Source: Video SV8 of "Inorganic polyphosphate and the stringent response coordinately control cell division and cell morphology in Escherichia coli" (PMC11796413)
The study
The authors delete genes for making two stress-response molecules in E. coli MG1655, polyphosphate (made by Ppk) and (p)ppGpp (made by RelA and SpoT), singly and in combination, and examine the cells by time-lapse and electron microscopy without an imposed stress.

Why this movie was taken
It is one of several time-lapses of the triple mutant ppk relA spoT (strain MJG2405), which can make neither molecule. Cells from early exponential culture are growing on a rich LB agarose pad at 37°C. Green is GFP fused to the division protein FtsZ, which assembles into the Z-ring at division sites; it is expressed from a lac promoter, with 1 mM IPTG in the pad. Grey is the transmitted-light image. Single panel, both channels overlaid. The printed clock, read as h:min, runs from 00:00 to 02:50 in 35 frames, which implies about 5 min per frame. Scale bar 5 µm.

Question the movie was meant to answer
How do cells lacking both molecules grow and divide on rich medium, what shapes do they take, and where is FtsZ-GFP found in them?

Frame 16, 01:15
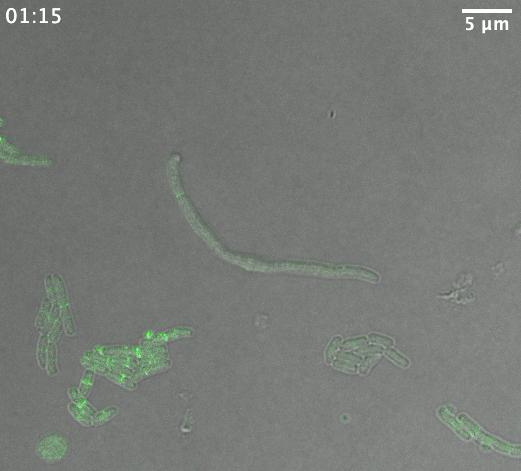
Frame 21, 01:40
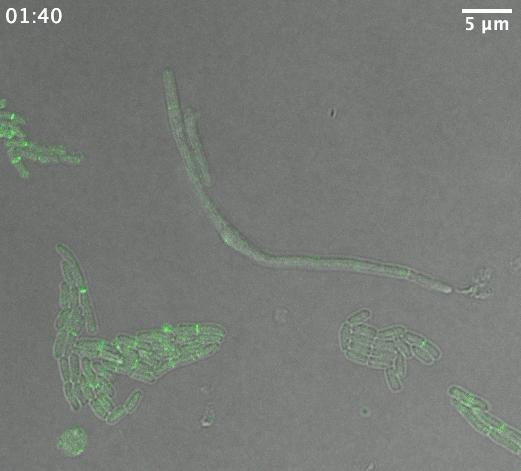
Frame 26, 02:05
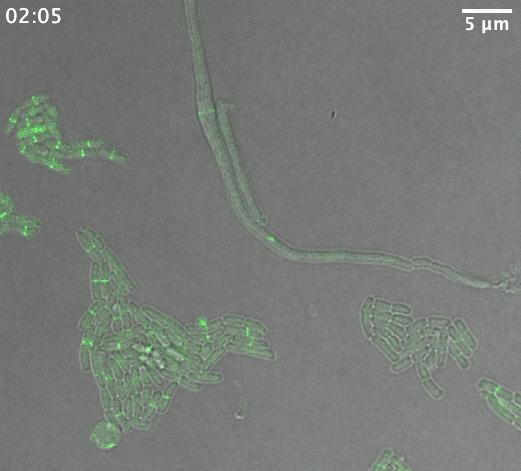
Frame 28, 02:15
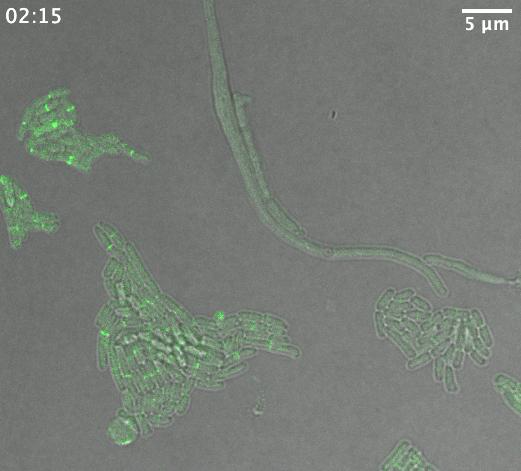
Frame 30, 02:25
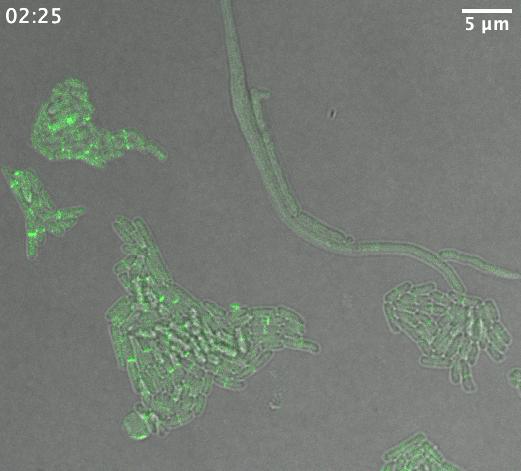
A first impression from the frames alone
Filament cuts fall at a near-constant distance from a pole, however long the filament is. Seen: a cell that stayed undivided from about 7 to 27 µm placed its cuts or bands roughly 5, 4, 4.3, 4.5 and 3.5 µm from the nearest end, while the parent body grew from 27 to about 41 µm. Interior sites lit up but did not divide. Known: filaments of uropathogenic E. coli also divide mostly toward their ends. Inference: the ends are competent one cell-length at a time, through Min patterning, end nucleoids that segregate first, or a division activator that is limiting inside. A length ruler measured from the pole differs from simple relief of a general division block, which should allow evenly spaced cuts.

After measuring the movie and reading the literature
Filament cuts near ends, but no fixed ruler
In one long undivided bacterium the first cuts did come near the ends, but each division mark moved away from the tip as the cell grew (one from about 3 to 8 µm), so the movie does not show a fixed distance from the end.

What could not be tested comes first. Min, nucleoids and late division proteins are unlabelled, and too few whole filaments are in view to relate cut distance to length. The count is one filament with three terminal sites, two of them seen to separate, plus one event in SV5.

The central cell starts with a midcell Z-ring that fails, leaving a bulge, and grows into a filament. I traced it from pole to pole and read its FtsZ-GFP bands (13, 21).

Part of the observation holds. The sites used first are terminal and begin at similar distances: weak bands 3.0 µm from both poles at 18.9 µm, the left site at 3.1 µm at 23.7 µm, and a second left site at 3.7 µm at 41.1 µm (21).

A constant cut distance does not hold. Sites move outward until the piece separates. The left site goes from 3.1 to 4.2 µm in ten minutes; the right one from 2.8 to 7.8 µm between frames 17 and 26, free only in frame 27 (2, 21). Its distance doubles every 5.9 frames, close to the filament's 5.5 (39). The reader's value of about 4 µm at that end is a reading from frame 20. One caution: two neighbouring sites may be mixed in the right-end series (9).

The reader's remark that interior sites lit without dividing stands for the moving focus and the failed midcell ring. From frame 28 a round body with a GFP gap sits 12.6 µm from the right pole (9, 39). I first took it for an interior cut. Further tests did not support that: no FtsZ band was found there in 5 of 6 earlier frames, and known cuts show no consistent gap (41). It resembles the paper's voids (40, 44), though a mini-cell as in Fig S6 (45) is possible. I do not use it against the ruler.

In SV5, a ppk relA filament also releases an end piece, its ring moving from 4.6 to 7.2 µm before separation (37); that cell's earlier cut was not terminal (27). Wild type has no filaments to compare (25).

The paper plots ring position against length. By my eye-reading, ppk relA medians are 3.4-4.9 µm from the pole, but triple-mutant cells near 29 µm carry rings along the whole length (20, 29). UPEC filaments are already known to divide mostly near their ends (36, 38).

My reading is ordinary end-first division, with rings carried outward by growth during slow constriction. A ruler for ring onset is not excluded, but three sites in one filament cannot establish it.

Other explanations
1. Pole-measured ruler or end-limited activator acting on cuts: about 10%. For: similar onset over about 19-41 µm; no interior cut proven. Against: drift, unequal pieces, and interior rings in the paper's longest triple-mutant cells (Fig 5C).
2. Fixed fraction of length: about 10%. For: Fig 5C clusters near 0.25 and 0.75 in ppk relA. Against here: 0.13-0.16 for the first left ring and 0.09 for the second.
3. Random placement: about 10%. For: the paper says rings form nearly anywhere. Against: similar onset at 3 sites, a small number.
4. Choice of frame produces the apparent constancy of the right-end number: compatible with the best reading.
Separate question, the interior round body: void about 50% (sudden onset, no earlier band, resembles Fig 8A and S14); mini-cell at an interior septum about 35% (resembles Fig S6); lying over the filament about 15%. Only the second would be an interior cut. The drift result does not depend on it.
5. Effect of induced FtsZ-GFP: not testable here.

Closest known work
Nearest opened: PMC9233674 (36, 38), UPEC filaments reverting after infection. Same: about 75% of first divisions away from midcell, mostly toward the poles; small end pieces; rings that form and vanish without division. Differs: infection filaments; DamX rings mostly near 1/4, 1/2, 3/4 of length, with distance from a pole in µm also plotted; cites cephalexin filaments with FtsZ rings at constant intervals. Left as new: only that end-first cutting is seen in one ppk relA spoT filament, with drift of the site measured.
PMC5061873 (abstract only, 30): FtsZ-deprived filaments keep potential division sites, all of which become active; differs in using all sites.
PMC11796413 (source, opened): Fig 5C as above.
Recalled work on size laws in filamentous E. coli was not found by search (33); a lead only.

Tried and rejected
Interior cut as a counterexample: first favoured, now withdrawn as evidence. Centre-line transmitted light was weak (z -0.9 to -2.7; 37), the GFP gap test did not show a consistent gap at known cuts (41), no FtsZ band preceded it in 5 of 6 frames (41), and Fig 8A and S14 show similar voids (40, 44). Stage drift: a fixed speck stays put, so site drift is growth (2, 8). The moving focus is not the round body: spacing grows from 2.1 to 3.8 µm over frames 28-33, then reads 3.3 and 3.2 in frames 34-35, where the focus was hard to place (37). SV7's bottom filaments are cut by the field edge (28).

